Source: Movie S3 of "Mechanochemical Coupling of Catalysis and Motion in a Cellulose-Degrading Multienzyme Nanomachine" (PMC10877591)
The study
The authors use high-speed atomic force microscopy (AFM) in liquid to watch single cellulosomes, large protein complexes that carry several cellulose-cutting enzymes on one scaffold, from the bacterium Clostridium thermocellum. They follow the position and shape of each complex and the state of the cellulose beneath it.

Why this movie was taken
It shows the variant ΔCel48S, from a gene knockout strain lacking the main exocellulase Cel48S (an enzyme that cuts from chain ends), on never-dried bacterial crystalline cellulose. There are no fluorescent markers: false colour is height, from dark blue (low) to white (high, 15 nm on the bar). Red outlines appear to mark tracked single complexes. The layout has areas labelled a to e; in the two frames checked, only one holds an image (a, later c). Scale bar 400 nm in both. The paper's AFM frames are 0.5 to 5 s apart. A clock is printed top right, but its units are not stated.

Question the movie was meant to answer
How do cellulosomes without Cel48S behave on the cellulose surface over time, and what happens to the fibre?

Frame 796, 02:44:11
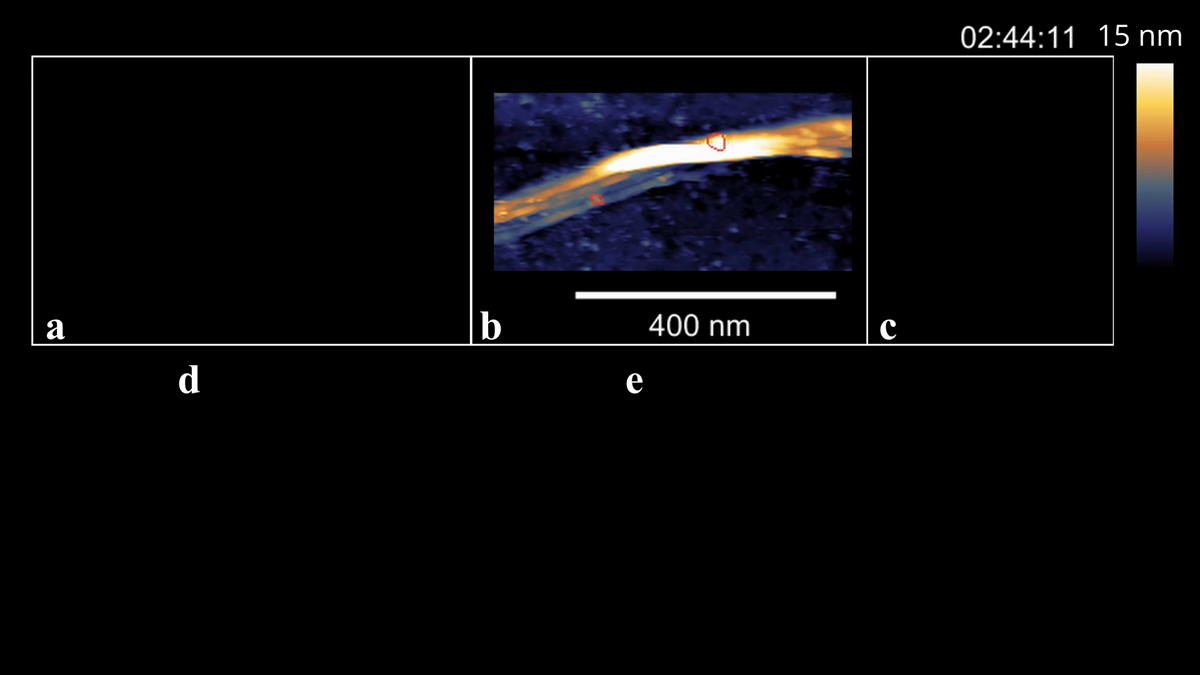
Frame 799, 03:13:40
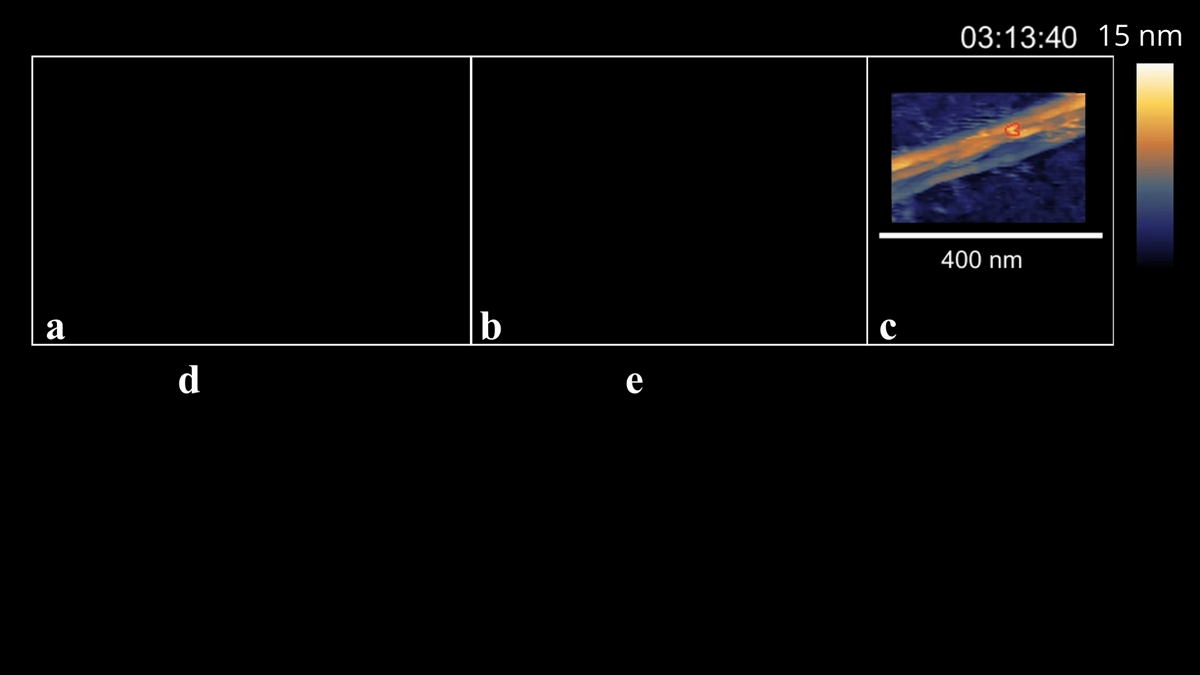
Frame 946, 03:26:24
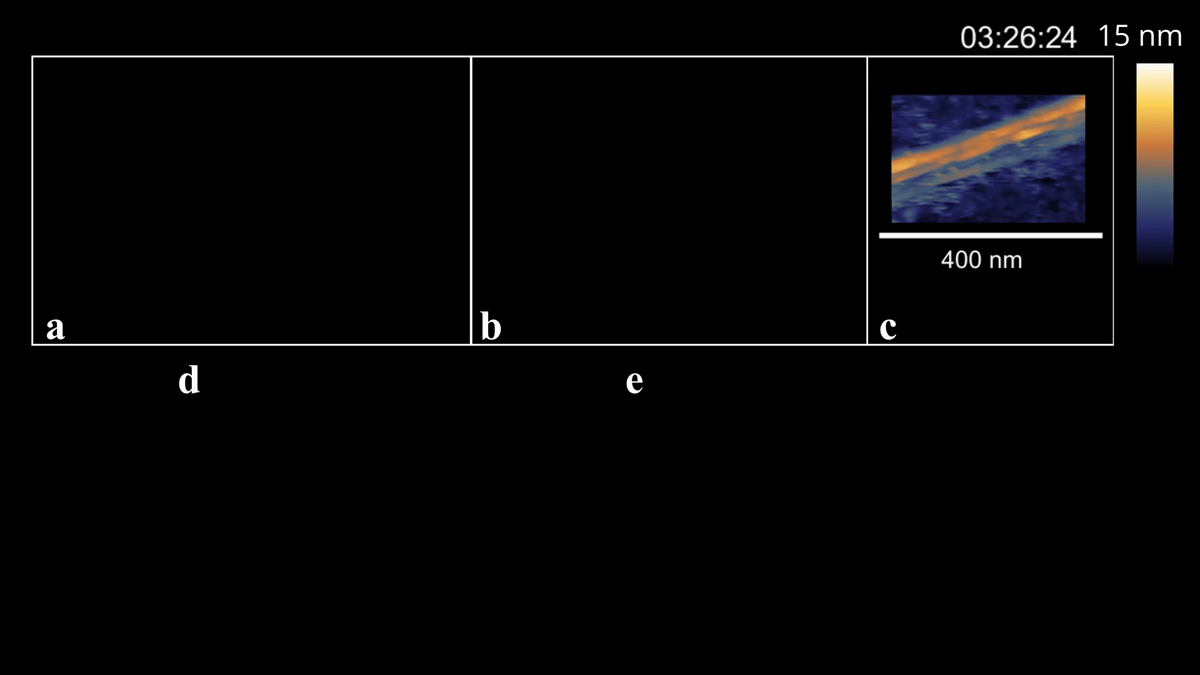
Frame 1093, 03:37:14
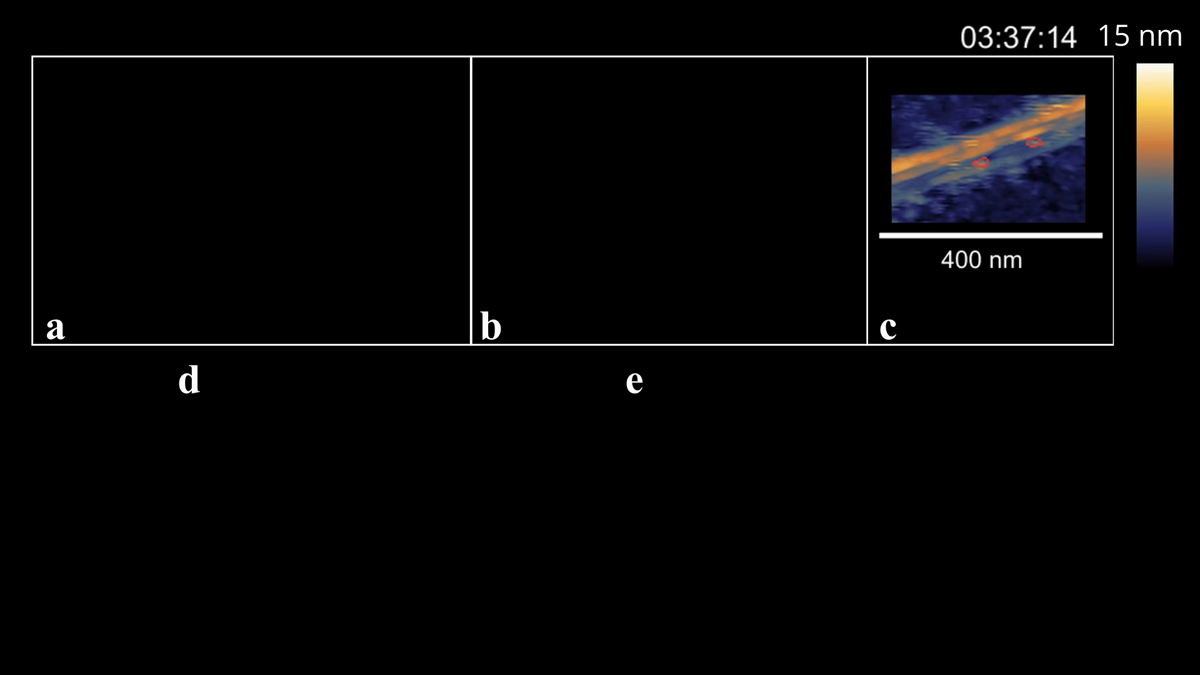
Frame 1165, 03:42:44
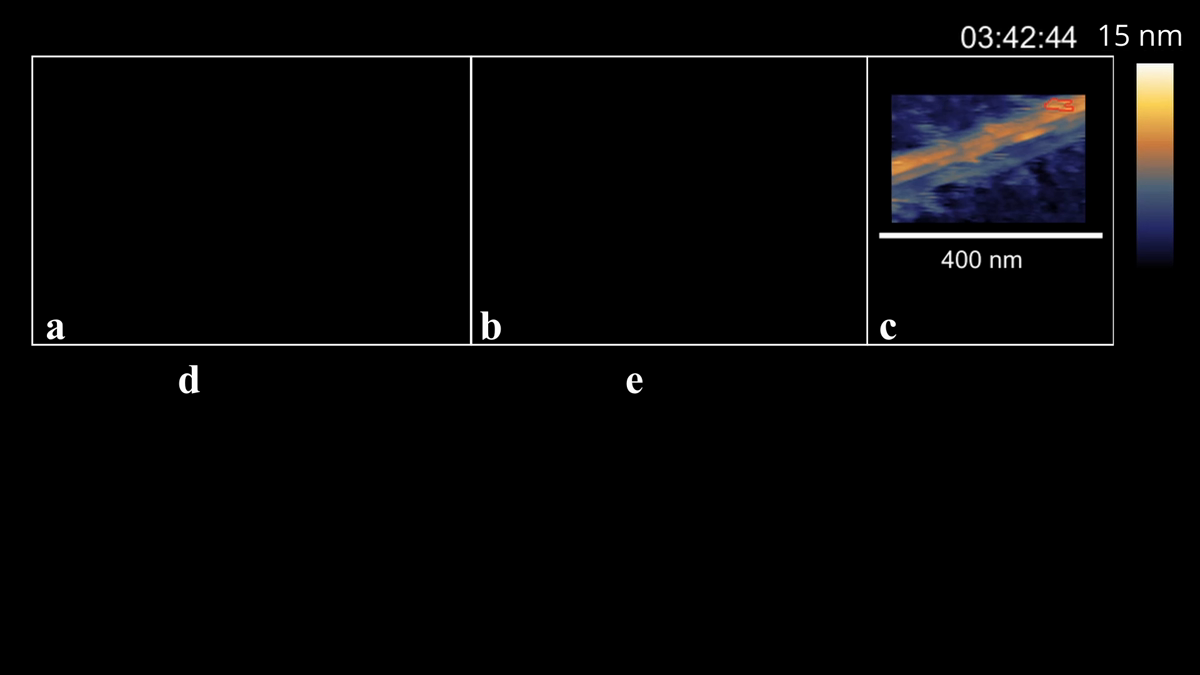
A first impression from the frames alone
The two fastest apparent runs go in opposite directions on the same strand. Seen: an elongated raised body lies successively farther back by about 90 nm in 22 s (03:24:16-03:24:38), and another goes forward by about 115 nm in 43 s (03:38:07-03:38:50). Established: chains within a native cellulose crystal are parallel, and a given exocellulase runs in one chain direction. Inference: both directions on one strand mean either adjacent fibrils of opposite polarity, enzymes of opposite end preference acting on different occasions, or non-catalytic sliding. With Cel48S gone, exocellulases of the other end preference could matter more.

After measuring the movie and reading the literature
Apparent opposite runs may be separate landings
Two sequences of raised bodies seem to travel opposite ways along one cellulose strand in a mutant said not to move, but rearranged landings give such sequences about as often, so different complexes landing in turn is the likelier reading, although two real runs cannot be excluded.

What cannot be tested comes first. The complexes carry no identity, the scans are 10.65 s apart by the printed clock, and my chance test would detect two real runs only 30% of the time. The conclusion is therefore a preference, not a refutation.

What is seen: in the third recording of cellulosomes lacking Cel48S, outlined bodies take successive places on the upper strand, backward 91 nm in 22 s and, fourteen minutes later, forward 116 nm in 43 s (2 of 2 sequences). The first reader's numbers are right.

Is each sequence one complex? Two bodies are present together before the backward sequence. Streaks at 167-184 nm precede the forward one, so the wider sequence turns. In the forward sequence, excess volume ranges from 1377 to 4612 nm3 and the shapes lie near the scan line; in the backward sequence, the last two volumes agree, which favours one body.

With timing kept and places permuted, chain endpoints of net 80 nm or more average 1.95 against 4 observed (P=0.15), and both directions appear in 34% of permutations; with all panel outlines P=0.38. Other measurements lean the other way: simple chains p=0.013 and 0.045, 20-60 nm links p=0.058, blob frame shuffle P=0.052. This panel was selected for its runs, and the other two ΔCel48S recordings show no excess.

Native movers in Movie S1 go one way in each recording, 6 of 6 and 6 of 6. The 80-nm test finds one of these two recordings and misses the other.

Cause is untested. No loss of cellulose follows the backward sequence. The forward track reads 0.11 nm lower, but comparable changes occur elsewhere on the strand and earlier in time, and sitting bodies lift the reference. A few chains removed would not be visible.

The paper says none of 1066 such complexes moves; its plotted maxima, about 37 nm and 2.9 nm/s, are below these steps, so the authors probably did not join them. If the runs were real, mixed directions in one fibre would be expected from PMC8576811, and two-way motion of an exocellulase on a 5-nm scale is known from PMC11616356; only long excursions of ΔCel48S complexes would be new.

Judgement for these two sequences: separate landings about 60%, one complex sliding or hopping 25%, tip effects 10%, catalytic runs 5%. Faster scans with trace and retrace would decide.

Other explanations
(a) One complex travelling without catalysis (sliding, or hopping by release and rebinding), in at least one sequence: about 25%. For: the measurements listed as against the main reading. Against: coexisting bodies, forward volumes, no excess at net 80 nm. Not separable here. 
(b) Tip drag or streaking as main cause: about 10%. For: forward bodies lie near the scan line. Against: neighbours stay at 64-66 nm in frames 1102-1108 under the same tip. Needs trace and retrace images; untested. 
(c) Catalytic runs, by exocellulases of opposite end preference or on fibrils of opposite polarity: about 5%. For: mixed fibril polarity is known (PMC8576811). Measured against: backward track height relative to the rest of the strand changes +0.05 nm, no loss. Counter-measurement: the forward track changes -0.11 nm, lower than every other time tested (mean -0.03, sd 0.04, overlapping windows). I do not read it as removal, because the reference is lifted by 0.6 nm at 320 nm where bodies sit, other windows on the strand give -0.14 to -0.16, and the segment was lower still (-0.61) around frame 1039. Removal of a few surface chains is below detection and not excluded.

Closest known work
Nearest for the fibre: PMC8576811 (opened, passages; same group). Fibrils in one bacterial cellulose fibre are each degraded one way, but different fibrils opposite ways, even without Cel6A. Same: opposite directions in one fibre. Differs: free fungal cellulases with visible removal. 
Nearest for the motion: PMC11616356 (opened, passages). T. fusca Cel6B moves both ways at 0.17 nm/s in runs of about 5 nm with fast jumps. Differs: single free enzyme on an optical trap. 
PMC10877591 (source, opened): native movers one-way, ΔCel48S not moving. PMC9442579 (passages): enzyme clusters move one way. PMC8390518 (passages): Cel7A tracking, nothing relevant found there. 
Left as new only if the runs are real: roughly 100-nm excursions of ΔCel48S complexes, either way. That is not shown.

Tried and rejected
Drift: rejected, shifts at most 2 px while bodies shift 91-116 nm. Repeated frames: none in panel c. Kymograph chain test: 1 against 1.6 shuffled, p=0.78, but it missed the forward chain, so it is not used. Simple chain test: panel c positive (p=0.013, 0.045), panels a and b not (p=0.998 and 0.39; larger steps 0.20 and 0.35). For native movers in S1, it finds both recordings at 5-85 nm steps but at 20-85 nm only the lower one; the upper has 1 against 0.6, p=0.38. So long-step tests are not reliably sensitive. S1 outlines labelled 'sitting' also give excess chains in both signs (4:3 against 0.2; net 40, 1:2 against 0.46, P=0.017): either linking makes false runs or some sitting bodies shift. Native mover outlines are curated, so they are an easy control. A check failed by script error.

